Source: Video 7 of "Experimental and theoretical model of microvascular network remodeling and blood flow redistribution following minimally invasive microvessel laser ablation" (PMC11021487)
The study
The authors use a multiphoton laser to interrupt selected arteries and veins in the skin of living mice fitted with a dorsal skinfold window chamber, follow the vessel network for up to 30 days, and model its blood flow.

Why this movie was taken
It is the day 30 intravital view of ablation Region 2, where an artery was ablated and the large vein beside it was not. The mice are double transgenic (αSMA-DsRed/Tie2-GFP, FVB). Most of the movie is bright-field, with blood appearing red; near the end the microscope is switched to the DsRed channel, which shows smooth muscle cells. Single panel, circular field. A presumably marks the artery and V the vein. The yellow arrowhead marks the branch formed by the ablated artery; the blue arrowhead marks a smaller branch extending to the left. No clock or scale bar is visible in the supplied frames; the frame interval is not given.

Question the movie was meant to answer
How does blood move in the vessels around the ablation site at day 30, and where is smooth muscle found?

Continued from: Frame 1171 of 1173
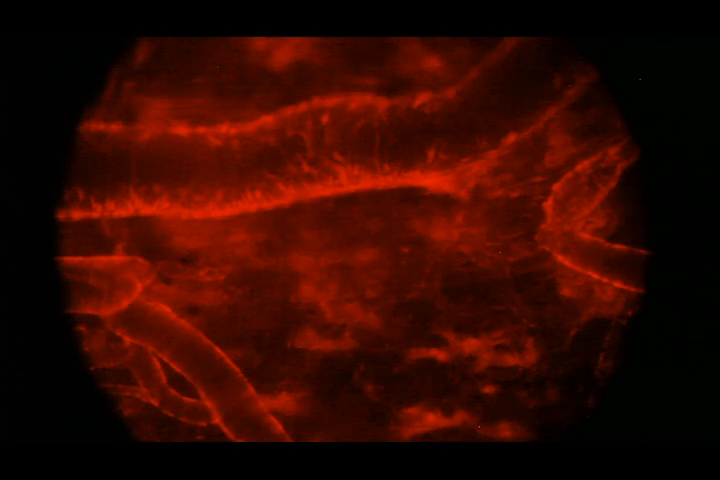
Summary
An artery is a muscular delivery line, so when one is cut its flow must find other branches. Thirty days after ablation, this skin is well perfused around a missing arterial segment, but its flow is not settled. From frames 1 to 625 the artery's wide lumen ends beside old, probably haemosiderin deposits, and a thin vessel carries red cells from its tip into the gap. Beyond the gap, blood runs through the bent vessel, and fine vessels drain from the fat toward the vein's tributary. After a stated three-minute gap (frames 628–700), layout and calibre are unchanged, making sustained constriction unlikely. Flow in the yellow-arrowhead branch then becomes readable: a stream from the trunk meets one from the far end near the mouth of the blue-arrowhead branch. The trunk's stream slows by about half by frame 991. Dim fluorescence appears at 994 and αSMA-DsRed at 1144. By 1171, smooth muscle encloses the arterial end and follows its branches, but no paired muscular walls span the gap. The likely history is lasting loss of the trunk with collaterals sharing its territory, though this movie shows only the outcome.

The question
The movie answers it largely. After the gap, blood moves from the trunk into the yellow-arrowhead branch and meets blood arriving from its far end, so the blue-arrowhead branch is probably the outlet for both (frames 700–991). Before the gap that branch's flow could not be followed in the frames I had. The authors describe it as retrograde, which would make the later flow a reversal. Blood also enters the gap through the thin vessel at the trunk's tip, before and after the pause. Weaker motion suggests that it enters from the opposite side too, but a complete bridge is not shown. Flow in the vein and the blue branch, and absolute speeds, stay unknown. Frame 1171 shows smooth muscle along the trunk and around its end, both branches, the bent vessel and the vein, where it forms a sparser coat. Most scattered signal in the gap cannot be assigned confidently.

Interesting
Two streams meet inside one arterial branch, so a pressure balance point lies there, and modest changes in tone could shift it or reverse a segment. I am confident of the opposing streams, less of the cause. In mice, collateral segments exposed to reversed as well as increased flow enlarge more than those with increased flow alone [PMC6118158]. Daily red-cell velocimetry with diameter tracking, and a local vasodilator on one supply, would test whether this unstable branch remodels differently.

Beyond the arterial tip, a thin αSMA-DsRed strand in frame 1171 lies at the end of the thin perfused outlet. It is probably the wall of a small vessel with contractile cells, but pericytes or nearby myofibroblasts are possible; my confidence is moderate. Intravascular dextran with depth stacks would trace the lumen and show whether it crosses the gap, and calponin or smooth-muscle myosin staining would help identify the cells.

Pigment persists at day 30, and glowing patches match some brown marks in frames 994 and 1141. Macrophages may still hold digested blood and influence repair nearby. I am fairly confident of old bleeding, unsure of the cells. Perls' iron stain with F4/80 would identify them, and macrophage depletion would test their role.

